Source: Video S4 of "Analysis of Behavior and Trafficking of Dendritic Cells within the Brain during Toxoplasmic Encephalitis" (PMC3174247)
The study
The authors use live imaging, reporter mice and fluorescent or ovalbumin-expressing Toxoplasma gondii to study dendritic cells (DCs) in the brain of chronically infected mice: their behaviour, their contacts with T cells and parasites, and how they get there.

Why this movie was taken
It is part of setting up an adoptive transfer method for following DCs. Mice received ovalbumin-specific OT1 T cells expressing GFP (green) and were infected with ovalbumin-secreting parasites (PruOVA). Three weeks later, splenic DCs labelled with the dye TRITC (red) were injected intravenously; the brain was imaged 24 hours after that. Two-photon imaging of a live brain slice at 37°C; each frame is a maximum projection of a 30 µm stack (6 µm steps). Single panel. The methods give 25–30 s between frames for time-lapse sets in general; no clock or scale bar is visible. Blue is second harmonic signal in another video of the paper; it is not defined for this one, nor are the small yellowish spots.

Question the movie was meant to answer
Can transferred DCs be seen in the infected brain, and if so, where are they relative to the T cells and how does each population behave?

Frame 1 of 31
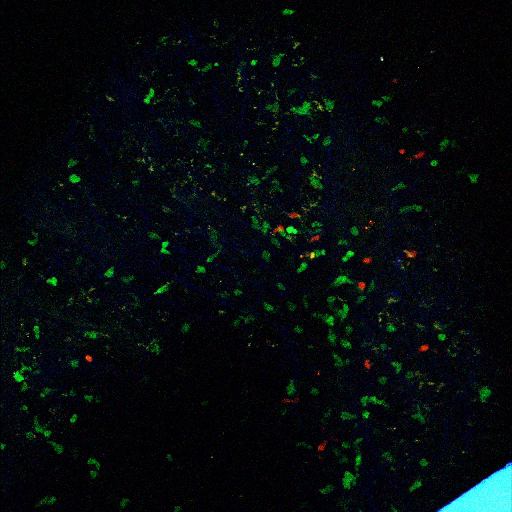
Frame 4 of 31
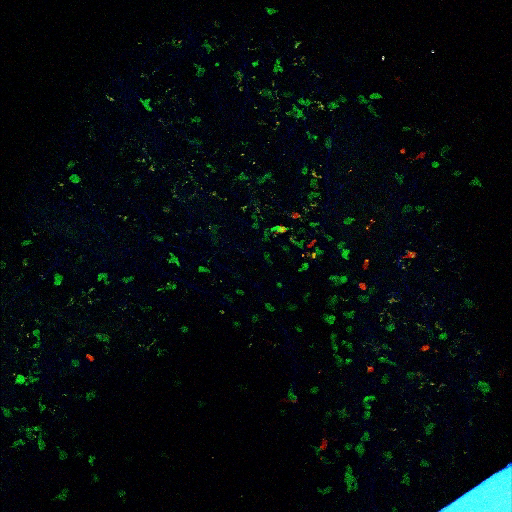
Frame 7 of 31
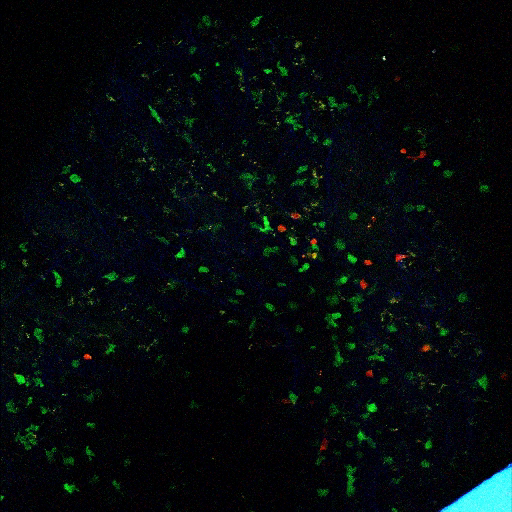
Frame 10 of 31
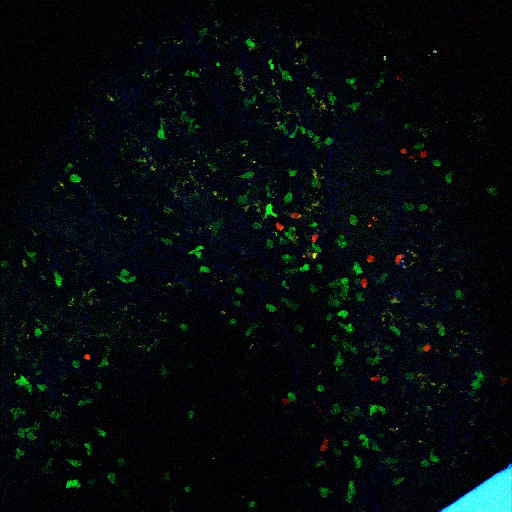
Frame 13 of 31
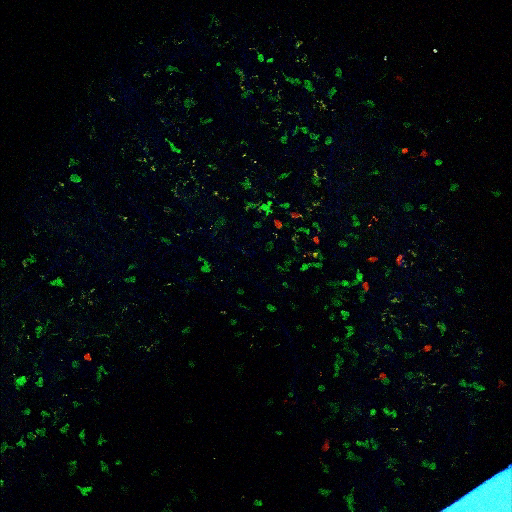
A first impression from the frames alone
A crawling T cell stops beside a speck ring with no labelled DC nearby. Seen: this bright spindle-shaped T cell crawls downward over frames 1-15, at times with a thin trailing tail. From about frame 16 to 31 it stays near one spot while it shortens, grows short branches and reshapes. No TRITC-labelled DC lies beside it, and another T cell comes up on its left around frame 28. Known: a moving T cell can stop on meeting its antigen, and the ovalbumin here comes from unlabelled parasites. Inference: the stop is a real change in behaviour during the movie, unlike the cells that were compact from the start. It may mark an unlabelled host antigen-presenting cell, infected cell or vessel. It contrasts with the brief visits of the other bright T cell to labelled DCs.

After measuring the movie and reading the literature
A T cell runs, then stops and rounds
In a slice of Toxoplasma-infected mouse brain, one T cell specific for a parasite-made antigen runs about 65 µm, then stops, rounds up and shuffles within about 10 µm; at least two other T cells in the same field do much the same, and the movie cannot show why.

The cause of this stop cannot be tested in this movie: host antigen-presenting cells, parasites and vessels carry no label, there is no signalling reporter, and no movie shows infection without ovalbumin. What can be tested is whether the stop happens, and it does.

One bright ovalbumin-specific T cell crawls down the upper left of a brain slice from a Toxoplasma-infected mouse, and at about frame 15 slows sharply and rounds up above a ring of fixed specks. After drift removal it travels a net 66 px by frame 16; its mean step then falls from 5.2 to 1.6 px per frame, while fixed specks step 0.39 px. It becomes about half as elongated without losing brightness or area. A 54 µm bar in Figure 4C, which looks like a crop of frame 1, implies about 1 µm per pixel, so a run of roughly 11-13 µm/min if the paper's general frame interval applies. Continued running would have crossed far more than the 30 µm stack, so a dive in depth is unlikely.

Some measurements soften the claim. Block permutation gives p=0.08 rather than 0.0004. Tight arrest lasts about seven frames, and the cell then creeps, about 10 px at the end. It had slowed and resumed once before. 

Is it unusual? An automatic test flagged 6 of 86 tracks as run-then-stop. By eye, three are convincing, this cell and two others, one of these beside labelled DCs. The same test flagged nine starts, but several are linking errors, so I do not claim that starts and stops balance. In Video S3, 2 of 26 tracks were flagged, one convincingly, beside a CD11c-YFP cell. So this cell is not alone, but the numbers are small.

No TRITC-labelled DC comes within 105 px in any of the 31 frames. That says little about antigen-presenting cells, because Video S5 shows host CD11c cells filling much of such tissue. Contact with an unlabelled presenting or infected cell (about 0.35) and a pause independent of antigen (about 0.45) both remain open.

The source paper already reports motile, briefly pausing and rounded stationary T cells, and short and prolonged contacts with CD11c cells (Figure 2). Figure S2 adds only DC phenotype. Related work shows antigen-linked arrest in lymph node and TCR signalling in brain near replicating parasites. What remains new is a single example. The observation is confirmed, ordinary, and unexplained.

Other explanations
1. Antigen recognition on an unlabelled APC or infected cell, as the cause of this pause: about 0.35. For: OT1 cells, OVA parasites, rounding; the paper links rounded T cells with prolonged contacts; one comparison stop is beside labelled DCs. Against: no reporter or label; tight arrest lasts only about 7 frames and creeping follows.
2. Antigen-independent pause (intrinsic, matrix or vessel): about 0.45. For: earlier slowing in the same cell. Against: nothing decisive, but the start/stop balance that would support it is unreliable.
3. Continued movement in depth: 0.05-0.1. Against: 16 more frames at running speed would be about 80 µm, beyond the 30 µm stack; brightness held. Small z movement cannot be excluded.
4. Drift, splice or tracking artefact: <0.03. Against: speck control, continuity by eye.
5. Slice damage or phototoxicity: about 0.05. Against: median step of tracked cells does not decline, though it includes linking errors; the cell keeps reshaping.
6. The speck ring as target: about 0.05. The cell stops above it, not on it; specks are fixed, probably autofluorescent (inference).

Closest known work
Nearest: PMC3174247 (source, opened). Same cells, parasite and tissue; reports T cells that pause briefly and T cells rounded and stationary. Differs: population data from the CD11cYFP experiment; the run-to-stop moment of one cell is not shown. What is left as new is only that one example.
PMC2700268 (opened, passages): same OT1GFP/PruOVA system in lymph node; fast, slow and constrained (0-2 µm/min) cells, arrest and rounding early; without OVA, slowing but no preponderance of stopped cells. Differs: lymph node.
PMC9249239 (opened, passages): Nur77-GFP OT-I in PRU-OVA brain; signalled cells near tachyzoite replication, a few near cysts. Differs: TCR signal, not the stop of a single cell.
PMC10556561 (opened, passages): brain T cells; arrest coefficient 0.193 for Plasmodium-specific CD8 cells; correlated random walks. Differs: mostly another infection, intravital.
PMC5372813 (opened): no motility match in the passages read.
PMC2696229 (Wilson 2009) and PMC3387349 (tried for Harris 2012): not in the open collection, untested.

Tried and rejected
Drift or splice: rejected. Loss into depth: disfavoured. Field-wide slowing: not seen. My own claim that stops balance starts: withdrawn after checking the tracks by eye. A second bright cell below the ring as a matching stop: not counted, its track jumps to a stationary neighbour at about frame 15. A faint fixed cell under the stop in the frame 1-10 mean: none obvious, but an unlabelled cell would not show. A check opened an unrelated paper and is not used.

